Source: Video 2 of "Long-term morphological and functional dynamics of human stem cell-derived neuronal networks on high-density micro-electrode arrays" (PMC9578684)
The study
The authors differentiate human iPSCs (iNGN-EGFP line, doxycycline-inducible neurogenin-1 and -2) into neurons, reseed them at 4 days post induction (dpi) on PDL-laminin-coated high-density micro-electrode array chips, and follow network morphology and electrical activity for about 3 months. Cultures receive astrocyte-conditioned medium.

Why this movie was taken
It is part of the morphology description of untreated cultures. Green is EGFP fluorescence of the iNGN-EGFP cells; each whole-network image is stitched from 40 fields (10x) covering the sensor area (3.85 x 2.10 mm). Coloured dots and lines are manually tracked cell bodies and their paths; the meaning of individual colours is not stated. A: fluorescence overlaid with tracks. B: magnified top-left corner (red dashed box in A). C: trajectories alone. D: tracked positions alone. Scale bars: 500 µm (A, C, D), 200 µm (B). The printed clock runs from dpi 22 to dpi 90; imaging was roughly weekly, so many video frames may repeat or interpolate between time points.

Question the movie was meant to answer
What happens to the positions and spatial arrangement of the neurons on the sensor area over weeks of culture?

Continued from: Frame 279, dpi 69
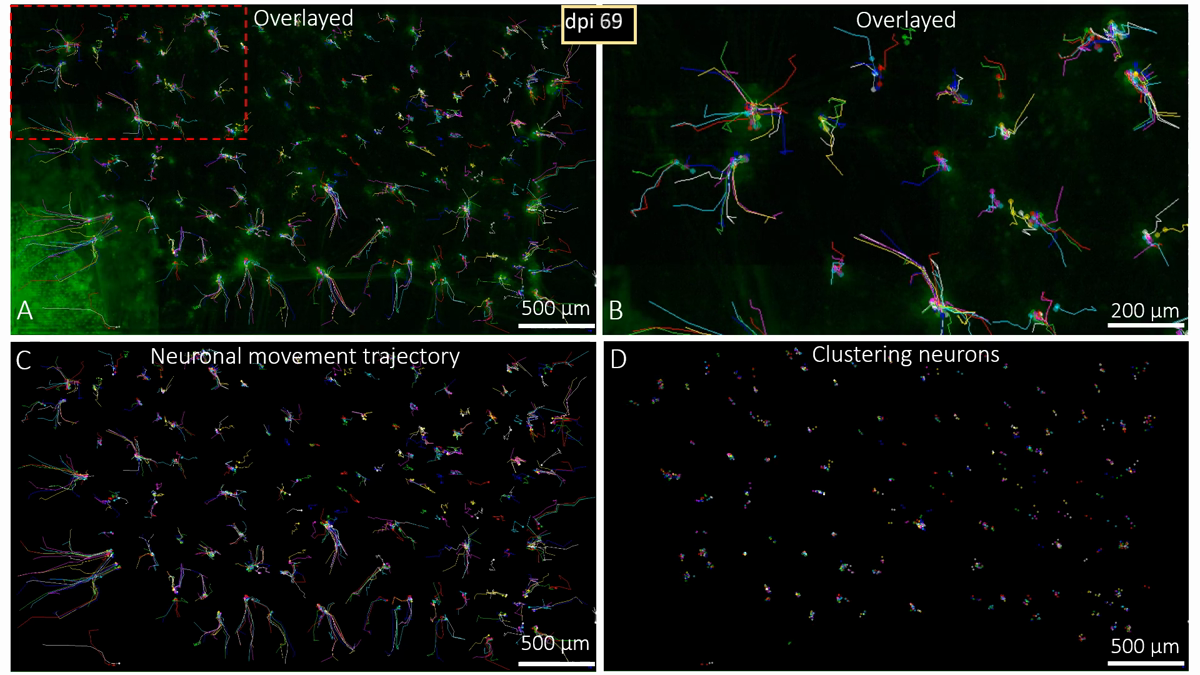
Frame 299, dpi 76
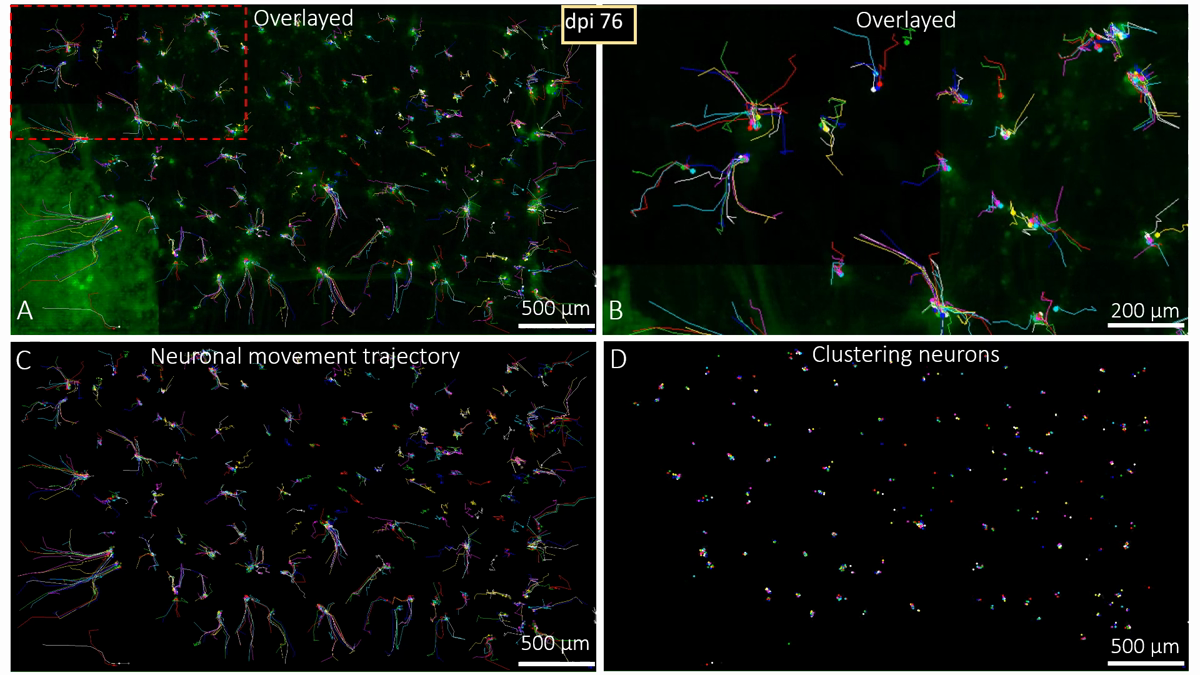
The EGFP-positive mass now reaches the clumps that lay ahead of it, while most clustered neurons stay near force balance. Its rounded upper margin passes just beyond the ends of the long inward paths, so real tissue, not only the haze I questioned, has advanced. How far is less certain. The lower-left fields drawn here do not match the authors' untracked recording of this culture at the same age, so they probably come from another session. In that recording, the front moved about 500 µm along the left border and 300 µm inward in the week, with real lobes rather than the straight stitching border seen here.

The upper of the two clumps facing it moved only about 100 µm in that recording, and about 140 µm by the tracks here, and now lies against the mass; its lower neighbour lies inside it. The mass has therefore caught up with or overtaken them, which neither simple pushing nor dragging by those clumps explains. A sheet spreading over or around them, by migration or growth, fits better, and probably carries them partway.

Elsewhere, including the magnified corner, centres shift by only tens of micrometres and few merge. Clumps near the left border look dimmer, but uneven field background prevents reading this as cell loss.

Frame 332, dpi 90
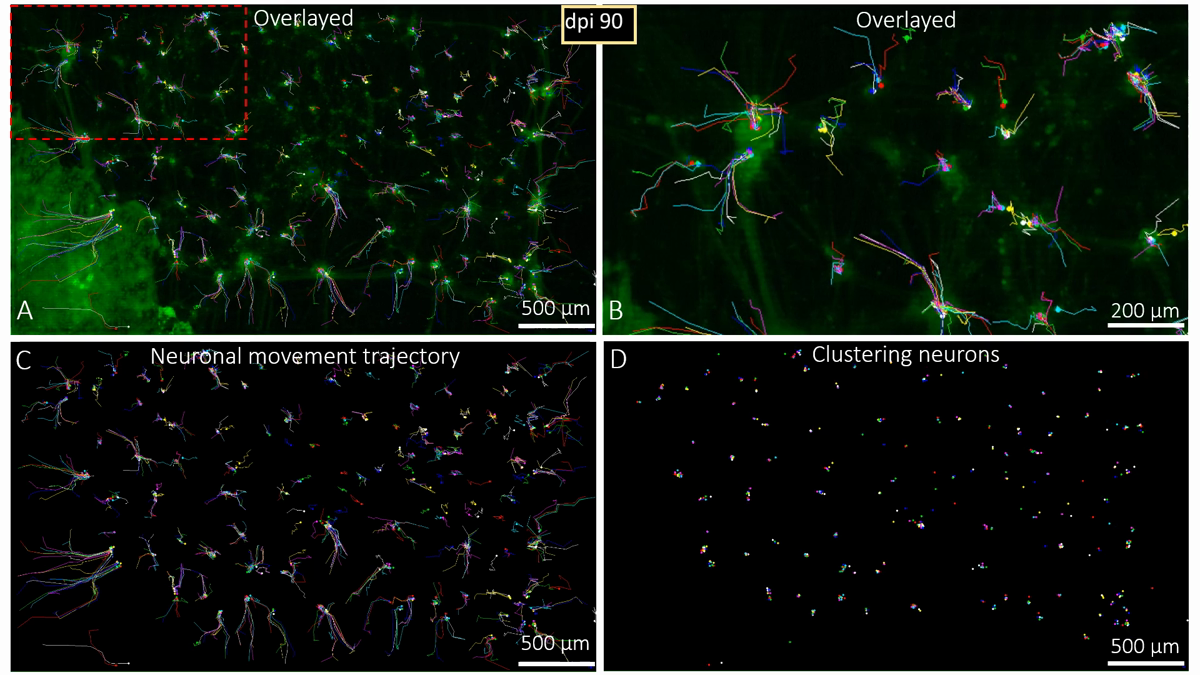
The clustered neurons have almost stopped rearranging: over these two weeks, the longest interval so far, most tracked centres stay within about 20-30 µm and few merge. The scattered cells of dpi 22 now occupy discrete clumps, typically 100-170 µm from the nearest neighbouring clump, joined by neurites. Probably, pulls from opposite sides balance and residual laminin anchorage holds each clump, leaving many electrodes without cell bodies above them.

The clumps near the left border shine again, and straight EGFP-positive fascicles run from them toward the lower-left mass. Their earlier dimming was therefore largely uneven field background, and at least these long links persist to dpi 90. A haze bridges two of the clumps, but their tracked cells remain separate.

The mass has lobes along its upper and inner margins, and bright new lobes at the lower edge, supporting a real tissue sheet. It looks unchanged since dpi 76 only because its main fields are practically the same picture at both ages, which makes the stillness of the clumps at its margin uninformative too. In the untracked recording of this culture, the front advanced another 130-150 µm or so in these two weeks, and the margin clump followed it by about 70 µm. Spread has therefore slowed several-fold but not stopped. Its origin remains unresolved.

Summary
Neurogenin-driven human neurons adhere to PDL-laminin, extend neurites and adhere to one another. Their arrangement probably reflects a contest between substrate anchorage and the combined effect of neurite tension and cell-cell adhesion, although the movie measures none of these forces; in cultured rat hippocampal neurons, straight bundles linking clumped cell bodies have been read as tense (PMC3222678). At dpi 22, cell bodies are scattered, singly or in small groups. By dpi 28 neighbours converge on many local centres and some border cells already shift inward; by dpi 36 the centres tighten and the left border moves further in. From dpi 42 to 55, whole clumps merge, straight EGFP-positive fascicles, probably taut, appear between some of them, and the borders keep drawing in. From dpi 63, most centres move only tens of micrometres, as expected if opposing pulls and remaining anchorage nearly balance. The exception is the lower left. A bright mass lies in that corner at dpi 28 and shifts inward; a larger, untracked EGFP-positive mass appears by dpi 63, spreads, reaches or overtakes nearby clumps by dpi 76, then advances more slowly to dpi 90. Clumps beside it are carried partway inward. At dpi 90, discrete clumps and some long fascicles remain.

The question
The neurons change from a scattered layer into separate, compact clusters, mainly by converging on nearby centres, then by merging clumps, with additional inward movement at the edges. The movie answers this clearly for tracked cells: separable groups fall from about 430 at dpi 22 to 290 at dpi 36 and 170 at dpi 55, then only to about 130 by dpi 90. It answers only partly for the whole population, because many EGFP-positive cells are untracked, and cell loss cannot be separated from crowding or dimming. The lower-left fields are practically the same picture at dpi 76 and 90, so changes there between those ages must be read from the untracked companion recording. Weekly sampling also hides actual routes and speeds, and the cause of clustering is not tested.

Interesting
First, the lower-left mass could be a migrating or folding cell sheet, or growth of cells that escaped cell-cycle exit. I am confident that tissue spreads, by roughly 300-500 µm in the week before dpi 76 and about 130-150 µm in the next two, but not of its origin. Imaging beyond the sensor, EdU labelling, and Ki67, SOX2 and MAP2 staining could distinguish these.

Second, border cells make some of the longest moves, mostly inward at the left, right and lower edges, beginning by dpi 28. Cells there may lack balancing outward pulls. I am fairly sure of the pattern, less of the cause. Laser-cutting border fascicles should make clumps recoil if they bear tension; inhibiting myosin II should slow the drift.

Third, clusters nearly stop merging while still separate, typically 100-170 µm from their nearest neighbour. Opposing neurite pulls may set this spacing, but depletion of nearby free cells or firm anchorage could too. I am moderately confident in the slowing. Varying seeding density or laminin, cutting links on one side, and nearest-neighbour analysis would test this.

